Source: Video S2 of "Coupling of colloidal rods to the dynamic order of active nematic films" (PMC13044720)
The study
The authors place micrometre-scale magnetic rods close to a cell-free active film, a dense layer of fluorescent microtubule bundles at an oil-water interface driven by kinesin motors and ATP. They track rods and film to study the film's flow, its nematic order (local filament direction, the director) and the forces it generates.

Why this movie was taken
It is a further example of a rod near a film, from the recordings without an applied magnetic field. Greyscale fluorescence microscopy, one panel; the streaky texture is the labelled microtubules. The rod sits in the water about 5 µm above the film, not in contact with it; rods in the study are 10-30 µm long. The blue circle is taken to mark the rod, as in a matching figure; the fixed green square is not explained. Acquisition was 2 frames per second if Video S2 (1 if Video S3); 94 frames. No clock or scale bar.

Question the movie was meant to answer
How do the rod's position and orientation behave over time relative to the film nearby?

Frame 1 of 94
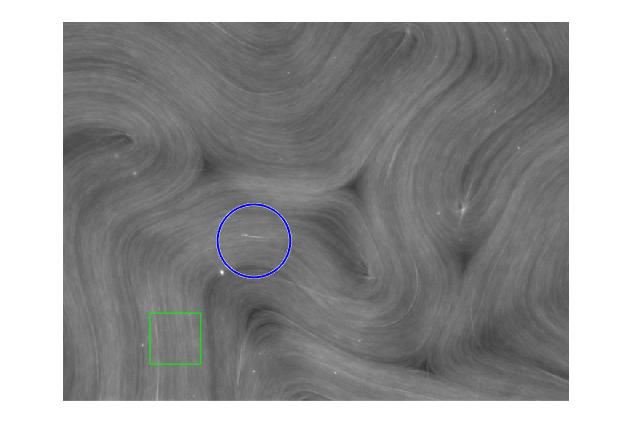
The film is a two-dimensional active nematic: kinesin motors burn ATP to slide microtubules of opposite polarity past each other, so bundles extend along their length and push fluid outward. In such extensile films, aligned bundles are unstable to bending; the bends sharpen into pairs of defects, and the comet-shaped +1/2 defects propel themselves while the three-armed −1/2 defects are mostly carried by the flow. The rod has no drive of its own here. With about 5 µm of water between them, the film probably moves and turns it mainly through viscous flow, so the movie tests whether the rod follows the local director, the flow, or both.

The film is already in a bent, defect-rich state typical of active turbulence. Bundles fold tightly around comet-like heads, and dark, three-cornered gaps, where microtubules are sparse, mark probable −1/2 cores. The rod, taken to be the thin bright streak inside the circle, lies over a gently arched, well-aligned stretch between these defects, nearly parallel to the bundles beneath it. In the boxed region, bundles run nearly perpendicular to the rod, so any alignment is local. One frame cannot show whether the film turned the rod into line or the match is chance.

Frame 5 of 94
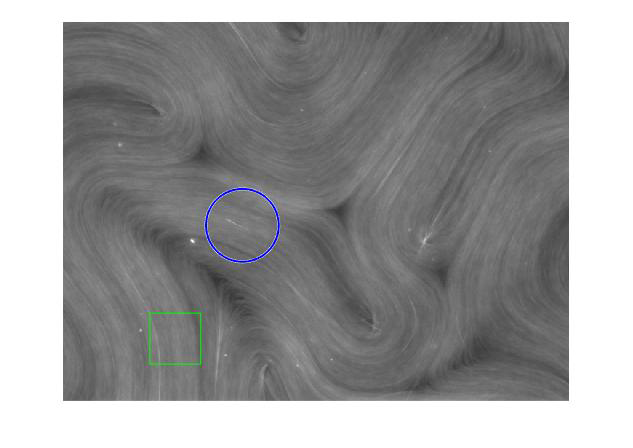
The motors keep the film churning, and over these four intervals (about 2 s if this is Video S2) the bright streak moves and turns with the film. The streak drifts the same way as the neighbouring bright speck and tilts from about 10° to about 26°. The bundles below tilt the same way as the arch straightens into a slope, so streak and director stay nearly parallel. The speck travels about twice as far as the streak, showing that flow varies over short distances. Such a velocity gradient could rotate both rod and director, so this match does not yet separate flow from nematic alignment.

The comet-like +1/2 defect beside the circle advances head-first, lengthening the fold behind it, and probably helps to reorient this stretch. Farther away, another comet head closes on a three-cornered gap but has not merged with it.

The streak slips off the circle's centre because the circle trails it by one frame. The streak is the rod: in a transmitted-light recording of the same field from this study, a straight, dark rod has the same position and tilt.

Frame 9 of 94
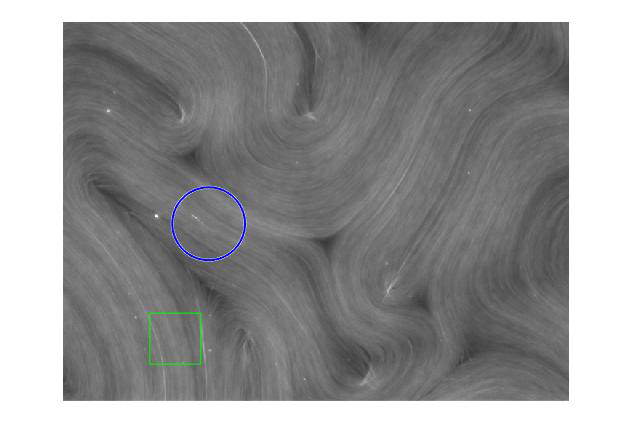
The film continues to carry the rod, and its motion looks like passive advection. Over four intervals the rod travels slightly more than its own length, at close to the speed of the film around it and roughly 20-30° off its own axis, so it is not simply gliding along the bundles. It also steepens from about 26° to about 40°, while the bundles beneath turn the same way. Rotation by flow and alignment with the director still cannot be separated: the film's local vorticity alone would give about this turn.

Beside it, a curved band of bundles folds more sharply: a tight comet-like head forms at the far end of a lengthening, microtubule-poor seam. This is probably bend instability producing a +1/2 defect, and the nearby speck drifts toward that head. Elsewhere, one comet advances quickly from the film's edge, and another closes on a three-cornered gap. The bright-tailed comet and its neighbouring gap instead travel together, without annihilating.

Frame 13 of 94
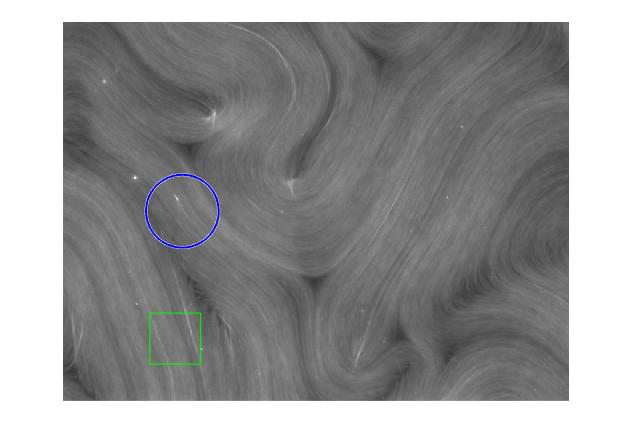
The film's shear turns the rod as well as carrying it. A comet-like +1/2 defect sweeps down past one side of the rod, while on the other side the neighbouring speck is carried the opposite way, along the path of the retreating fold. This opposed motion gives a clockwise local rotation, and the rod turns clockwise, steepening from about 40° to 60° over four intervals. The bundles beneath steepen too, so rod and director remain close. The film's rotation within about a rod length is clockwise and slightly exceeds the rod's turn, so vorticity and alignment still cannot be separated.

The rod's course turns even faster than its axis, from obliquely on one side of the axis to obliquely on the other, as expected if the flow sets its path. Its upper end is brightest, with a fainter straight body behind.

Near the boxed region, a small comet and its adjoining gap shrink into a frayed seam, probably approaching annihilation. Another comet leaves the field.

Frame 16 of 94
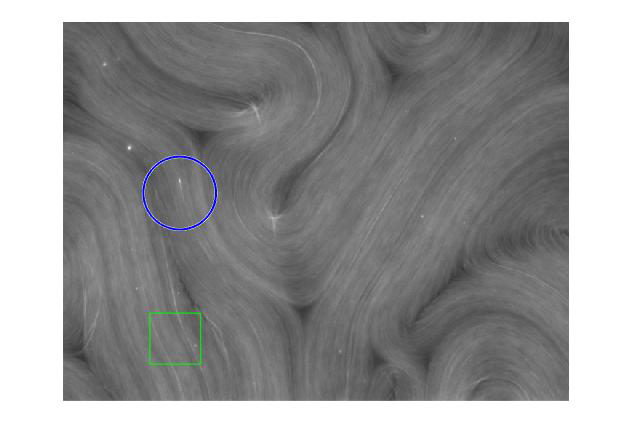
The film's shear keeps turning the rod while carrying it. Over three intervals the rod swings clockwise from about 60° to nearly upright, slightly faster than before. The comet-like +1/2 defect on one side still drives past in the opposite direction to the rod, while the speck on the other side covers nearly twice the rod's distance, so the clockwise velocity gradient persists. The film's local rotation matches the rod's turn of about 18°. The bundles beneath steepen too, leaving rotation by vorticity and alignment with the director still entangled.

The rod's course has swung round to run up the column of bundles, 20-30° off its axis. It moves at the speed of the film around it, as a passive passenger would: its heading follows the flow, whatever its orientation.

Above the rod, another comet runs ahead of the neighbouring three-cornered gap, so this pair separates. The frayed seam near the boxed region narrows as bundles close over it, and the bright-tailed comet leaves the field.

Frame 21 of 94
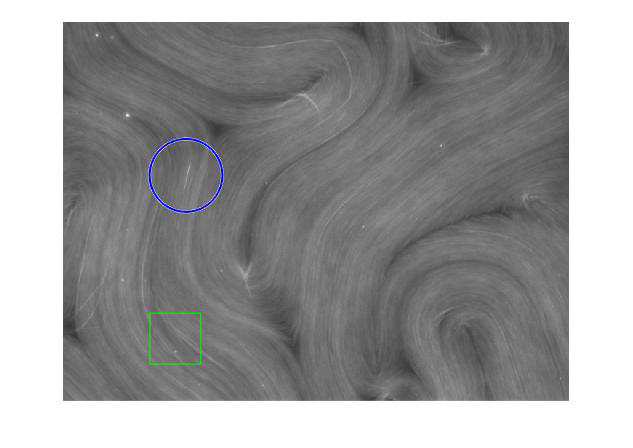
The film keeps turning the rod, but the rod's travel nearly stops. Over five intervals the rod passes through vertical and swings clockwise by about 20-25°, less per interval than before. The comet-like +1/2 defect that drove past one flank is now well beyond the rod and curving away, so the local shear has probably weakened. The bundles beneath lean over with the rod, leaving vorticity and alignment entangled. The rod covers about half the distance of the neighbouring speck, 20-30° off its axis, and its step per frame falls several-fold by the end, so the flow remains uneven and the rod is entering a slow region.

Elsewhere, motor-driven bending remakes the film. A frayed seam becomes a cleaner boundary as a tight hairpin, probably a +1/2 defect, pushes from its end toward a small arch. Beside it, a broad comet drives farther into the field, while another with a bright head enters from the opposite edge.

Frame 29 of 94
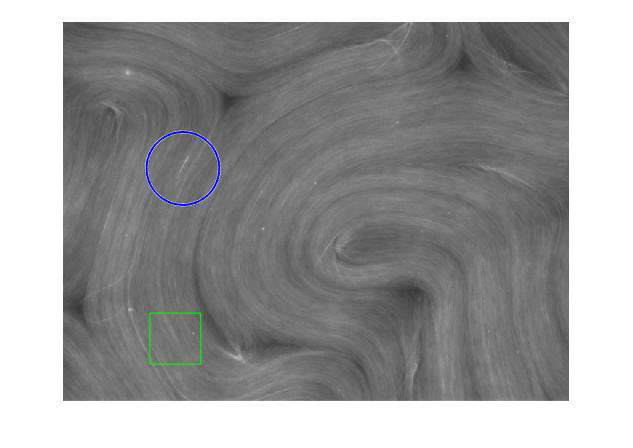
The rod nearly stalls because it now sits close to a stagnation point in the film's flow. Over eight intervals it moves only about a third of its length, with a slight sideways drift at the end, and the film around it moves at about a quarter of its typical speed. In the adjacent column of bundles, one speck moves away beyond one end of the rod while another moves the opposite way beyond the other. This separation fits extensile stress from kinesin-driven sliding, which stretches the column in both directions.

The rod still turns clockwise by about 10-15°, more slowly than before, and stays parallel to the leaning bundles beneath. A new comet-like +1/2 defect advances along one flank, while the earlier comet moves the other way beyond the opposite flank, and the film close to the rod still rotates clockwise. Vorticity and alignment remain entangled.

The broad comet travels many times farther than the rod, turning its head toward the rod's side of the field and sweeping bundles ahead of it. That push may explain the rod's late sideways drift.

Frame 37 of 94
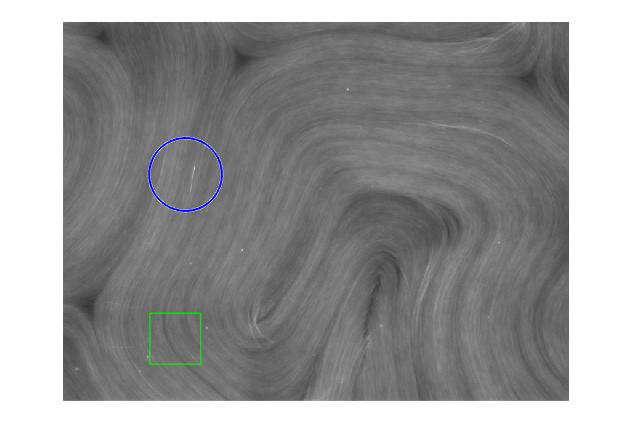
The rod reverses its rotation and then its drift as the surrounding flow reorganises. It turns back anticlockwise by about 15-20°, toward upright. It first creeps toward the departing comet's side, then swings back and along the column of bundles. The comet-like +1/2 defect on one flank runs head-first out of the field, while the broad comet, now a hairpin, turns and drives the opposite way beyond the other flank. The film close to the rod still rotates clockwise, by about 20° over this interval, so vorticity alone cannot explain the reversal. The film's stretching direction, however, lies roughly 20° anticlockwise of the rod, and this strain outweighs the vorticity, predicting a turn of the right sense though smaller than seen. Alignment with the director would act the same way: bundles beyond the rod's upper end are near-vertical, though those below still lean. An arch of bundles bulging in behind the departed comet probably pushes the rod back.

Elsewhere, a bend sharpens into a rising fold with a dark, microtubule-poor seam, consistent with bend instability.

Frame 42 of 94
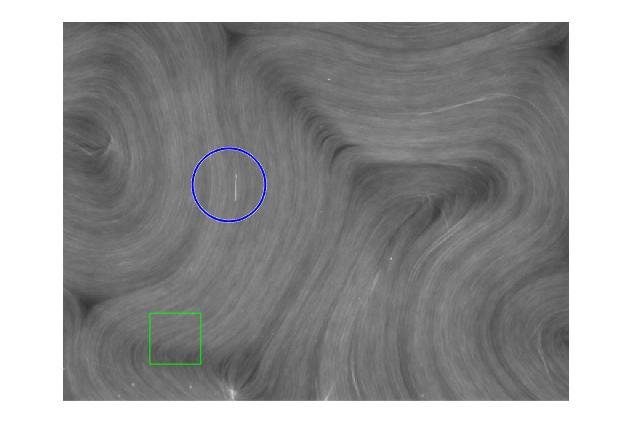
The film now pushes the rod broadside. As the arch of bundles behind it bulges farther in, a comet-like +1/2 defect appears at its core, head toward the rod, supporting my suggestion that this arch drives the rod. The rod moves almost perpendicular to its axis at a nearly steady pace, close to that of the film beneath, and covers more than its own length.

It turns another 10° or so anticlockwise to vertical, matching the arch's crest beneath it. The film near the rod again rotates clockwise, but it compresses ahead of the comet and stretches along the arch strongly enough to reverse the sense. Vorticity and strain together predict about the turn seen, although alignment with the director would look the same.

Ahead of the rod, bundles kink sharply along a dark diagonal band, consistent with bend instability where the advancing column meets crosswise bundles. The hairpin runs head-first to the film's edge, and bundles in the boxed region tilt as a dark bend forms beside its wake. The rising fold's seam closes as its head reaches the arch above.

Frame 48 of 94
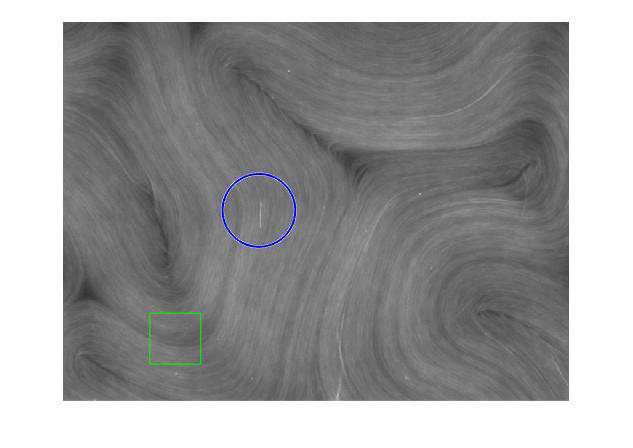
The rod's path bends with the comet's. The +1/2 defect behind it turns and drives down past its flank, opening a long microtubule-poor seam, and the rod's motion changes from mainly sideways to mainly along its own axis while its speed falls by about half. The advecting flow has therefore rotated and weakened, while the rod stays nearly vertical, as do the bundles beneath it. A speck beyond its other flank travels the opposite way, which suggests anticlockwise shear. Within about a rod length, however, the film shows little net rotation, and its stretching direction lies almost along the rod. Neither vorticity nor strain should then turn it much, so its steady angle needs no separate hold by the director, though that remains possible.

The kinked band ahead sharpens into a narrow seam between a three-cornered gap and a curved fold, probably bend instability producing a −1/2, +1/2 pair. Near the box, another bend extends into a comet heading away, while the boxed bundles flatten, then bow ahead of the advancing defect.

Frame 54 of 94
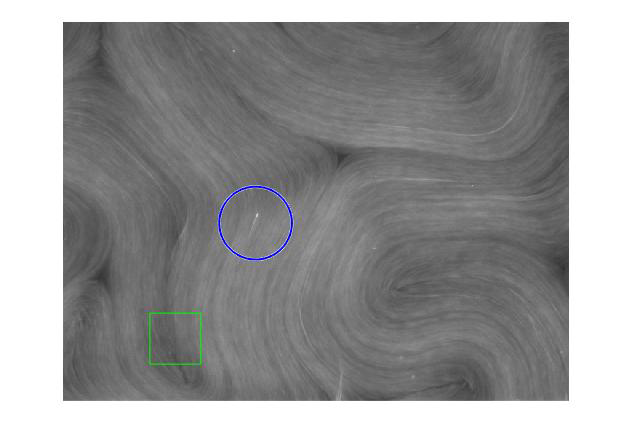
The film turns the rod with very little help from vorticity. The rod swings clockwise by about 15-20° over six intervals, mostly in the first four, and bundles beneath it take up the same lean. The comet on one flank still drives down, while specks beyond the other flank run up and around an arch, a distant pattern that alone suggests anticlockwise shear. Close to the rod the film hardly rotates, but its stretching direction lies clockwise of the rod, and this strain predicts a turn of the right sense and about half the size. The arch bows ahead of a +1/2 defect advancing head-first toward the rod. Compression ahead of it and stretching along the arch could turn rod and director together, so strain and alignment remain entangled.

The rod nearly stalls midway, then picks up speed on a new oblique course away from this comet, probably its push.

The descending comet crosses the boxed region, turning its bundles from crosswise to steep. Bundles close the kinked seam, leaving the three-cornered gap, probably a −1/2 defect.

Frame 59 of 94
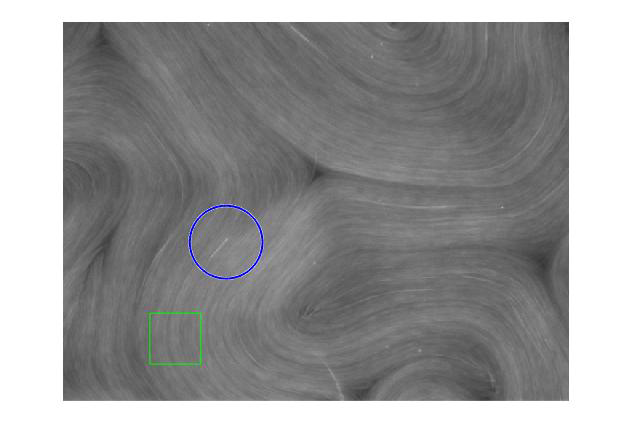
The film carries the rod faster as the +1/2 defect on one flank drives in. Over five intervals the comet's head covers more than twice the rod's distance, shrinking the gap between them. The rod speeds up away from it, drawn toward the boxed region, and swings about 20° clockwise with the bundles beneath. Its course, first oblique to its axis, ends within 20° of it.

Flow beside the advancing head outruns that near the three-cornered gap on the rod's other side, a gradient that should also turn the rod clockwise. Close to the rod this vorticity is weak, giving less than a third of the turn. The larger share comes from strain, with the film stretching along a direction clockwise of the rod. Alignment with the director would predict the same turn.

The arch ahead of the comet fills the box with smooth, steep bundles, replacing the seam. Beyond the comet, another arch pushes in from the film's edge beside a dark gap, probably a −1/2 core.

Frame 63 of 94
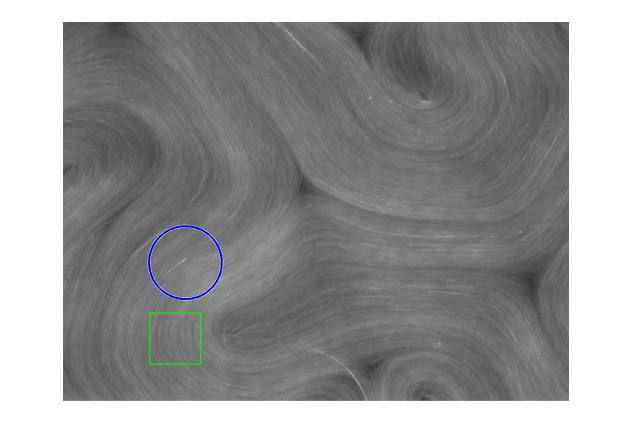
The advancing +1/2 defect still sets the rod's course: both travel the same way, but the comet's head covers about 1.7 times the rod's distance and reaches the edge of the boxed region. The rod keeps speeding up to about 0.4 of its length per frame, close to the speed of the film around it, while its path flattens and its axis turns another 10-15° clockwise with the bundles beneath, leaving it moving 20-25° off its axis. The three-cornered gap on its other side lags, but the comet's speed overstates the flow difference near the rod: the film there rotates only a few degrees clockwise. Strain adds about twice as much in the same sense, and together they account for most of the turn. Alignment with the director remains equally compatible.

In the box, bundles stay steep ahead of the comet. Elsewhere, a sharp-headed comet drives in from the film's edge, trailing a microtubule-poor core, and the fold at the near edge bulges inward, probably through continued extension and bending.

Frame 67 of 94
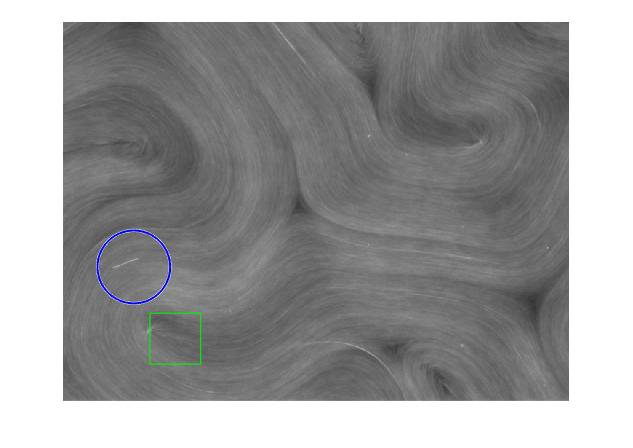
The rod is now between two +1/2 defects driving past it in opposite directions. The comet on one flank crosses the boxed region head-first and nearly draws level with the rod, covering about one and a half times the rod's distance. A second comet pushes in from the film's edge beyond the other flank, heading the opposite way. This counterflow predicts clockwise vorticity, and the rod turns about 15° clockwise over four intervals. Within a rod length, however, the film's vorticity and strain account for only part of the turn, while a wider area of film shows more clockwise rotation, so the sense fits but the cause stays open. Bundles beneath also flatten into the S-shaped band between the two comets, so director alignment remains a good explanation.

The rod keeps a nearly steady speed, but its path flattens and then tips back while the axis still slopes. Motion that began 25° off the axis becomes oblique, again favouring passive advection over gliding along bundles.

In the box, steep bundles give way to the comet's microtubule-poor core and crosswise wake. Elsewhere, the sharp-headed comet curves away, widening its distance from the three-cornered gap behind it.

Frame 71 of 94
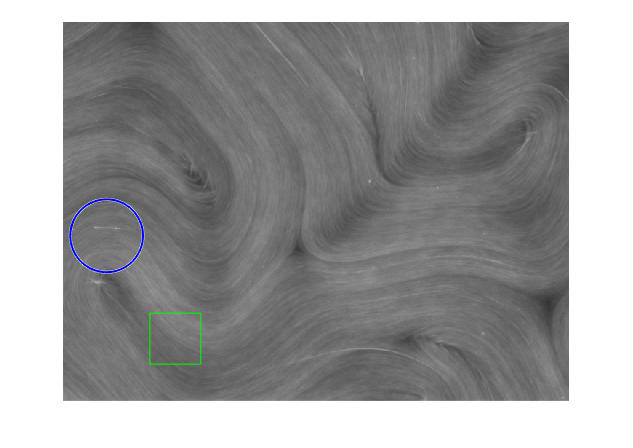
The rod is now pushed broadside by the +1/2 defect coming up behind it. Instead of passing the rod's flank, this comet curves in until its head points at the rod. It covers about 1.7 times the rod's distance and closes the gap, while the bundles bow into an arch beneath the rod. The rod's course swings from oblique to almost perpendicular to its axis, at slightly reduced speed and at close to the speed of the film beneath, again favouring passive advection.

The rod turns about 20° clockwise, staying near-tangent to the arch. The second comet still drives the opposite way beyond it, and close to the rod the film now rotates clockwise more strongly than before. Strain adds little here, so vorticity is the main flow contribution, though director alignment predicts the same turn.

Elsewhere, a comet and three-cornered gap draw together into a frayed seam, probably approaching annihilation, while bundles kink into sharp diagonal bands, consistent with bend instability.

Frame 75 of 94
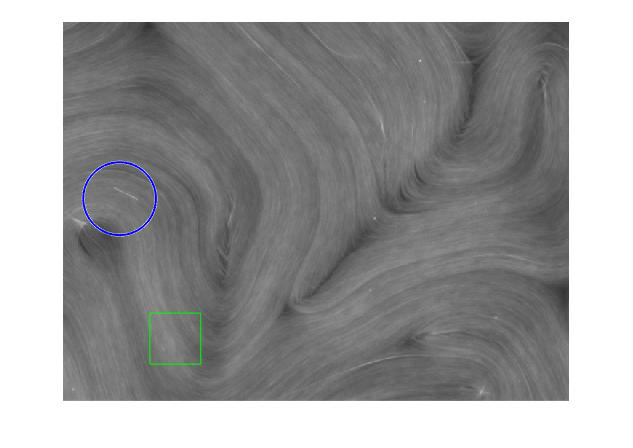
The rod is carried from the crest of the arch onto its shoulder and begins to circle between two oppositely moving +1/2 defects. The comet that pointed at the rod veers toward the near film edge, and although it covers about 1.6 times the rod's distance, the gap stops closing. The second comet still drives the other way beyond the rod. The rod's course curves clockwise by about 45° as it slows slightly, while its axis turns about 25°, so it still moves mostly broadside. This fits passive advection in a clockwise swirl, probably driven by both defects. Film within a rod length rotates clockwise more strongly than at any earlier stage, while strain opposes it and trims the turn. The rod lags or leads the bundles beneath by no more than about 10°, so director alignment remains possible.

Elsewhere, the frayed seam largely closes, leaving a small gap and a few frayed strands, as expected if its defects are annihilating. The diagonal kinks sharpen into a chain of folds, ending in a tight hairpin beside a three-cornered gap, consistent with continuing bend instability.

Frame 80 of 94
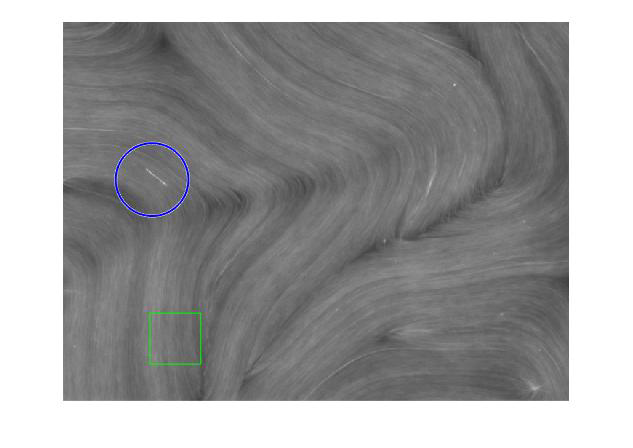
The rod slows as the +1/2 defect behind it runs out toward the near film edge and its core disappears from view, probably because a local driver of the flow is leaving. Over five intervals the rod's step per frame falls by about a third. Its course bends clockwise by roughly 20° before starting to swing back, while its axis turns only about 10°, so it stays mostly broadside. It remains nearly parallel to the bundles beneath. The film close to the rod rotates clockwise by more than twice the rod's turn, so vorticity alone overshoots. Stretching anticlockwise of the rod opposes it, and together they predict about the turn seen, as would alignment with the director.

Ahead of the rod, the arch's shoulder sharpens into dark chevrons between sloping bundles and a near-vertical column reaching the box. This is probably a new bend instability, and the rod is drifting toward it. The remaining frayed strands draw into a narrower bright streak beside a shrinking gap, so annihilation there looks close but is not complete.

Farther off, the tight hairpin drives away toward the film's edge as bundles close behind it. The folds left behind merge into another hairpin, trailing a toothed, microtubule-poor seam.

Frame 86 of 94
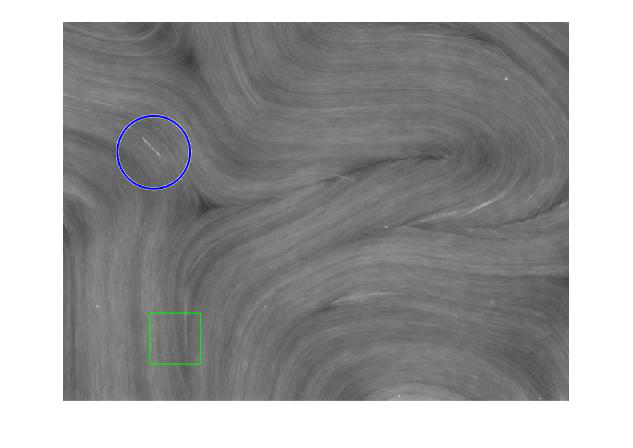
A defect pair unbinds ahead of the rod, and the rod's course peels away. The dark chevrons open into a microtubule-poor seam, leaving a three-cornered gap, probably a −1/2 defect, beside the rod, while a comet-like +1/2 defect drives off from the other end. Once distinct, the comet head advances roughly three times as fast as the rod and the gap only about half as fast, as expected if only the +1/2 defect propels itself.

The rod's course swings about 85° anticlockwise from its earlier line, and after a slow start it nearly doubles its speed. A speck in the column reaching the box moves up toward the rod's region, so extension of that column probably helps push it. Yet the rod's axis turns about 10° clockwise, still following the bundles beneath. Translation follows the flow while orientation changes separately: the film rotates clockwise by roughly twice the rod's turn, and strain in the opposite sense makes up the difference, so vorticity alone does not fit. The earlier clockwise circling did not persist.

Farther off, the toothed seam flattens and smooths as bundles close over it, and the gap beside the frayed strands fades into a thin bright streak, further supporting annihilation there.

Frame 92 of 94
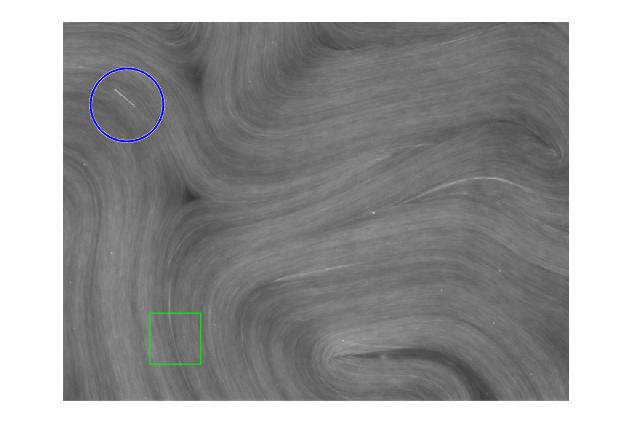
The extending column of bundles now carries the rod steadily away from the unbound pair. The rod speeds up by about 20-25% early in the interval and then holds a nearly straight course, mostly 10-30° off its own axis, while a speck lower in the column climbs at almost the same speed. This supports column extension as the push. The rod's tilt changes by only about 5°, anticlockwise, and it stays nearly parallel to the bundles beneath. The film close to the rod rotates clockwise, the wrong sense for this turn. Its stretching direction lies well anticlockwise of the rod, and the two together predict the small turn seen. Strain or director alignment must therefore be countering vorticity.

The three-cornered gap shifts about a third as far as the rod, while its former +1/2 partner runs to the film's edge about twice as fast as the rod, and bundles close the seam between them. Another +1/2 defect enters from the near edge, curving toward the boxed region and opening a broad microtubule-poor wake. A bright bundle elsewhere lengthens and bows into an arch, consistent with continuing extension and bending.

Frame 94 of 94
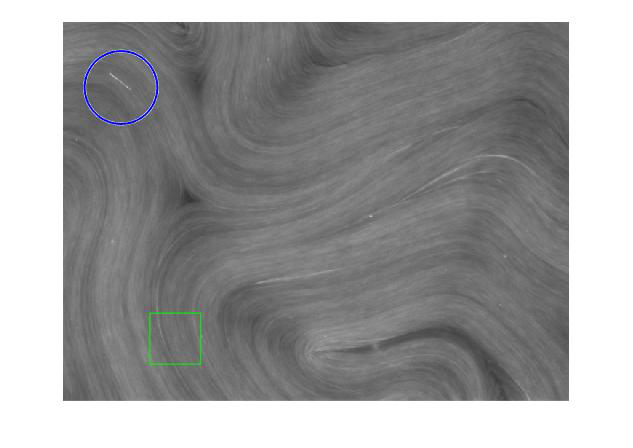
The column keeps extending beneath the rod, which still travels away from the nearly stationary three-cornered gap. The rod moves about 1.5 times as far as the lower speck, and a speck on its outer flank moves farther still, so the column is stretching as well as translating. The rod's course steepens to roughly 35° off its axis, yet its tilt changes by no more than a few degrees and stays close to the bundles beneath. Faster flow on that outer flank than at the gap predicts clockwise rotation, and the film close to the rod does rotate weakly that way. Its absence in the rod favours strain or director alignment acting against vorticity, though two intervals are few.

The entering +1/2 defect drives head-first toward the boxed region, slightly faster than the rod, lengthening its microtubule-poor wake. Bundles above that wake bow into a sharper ridge, probably through continuing bend instability.

Overall, the rod behaves like a passive passenger: its path follows the changing flow, while its axis stays near the local director. Vorticity alone does not explain its turning. Vorticity and strain together largely do, but the director turns in much the same way, so this movie cannot exclude a separate aligning effect.

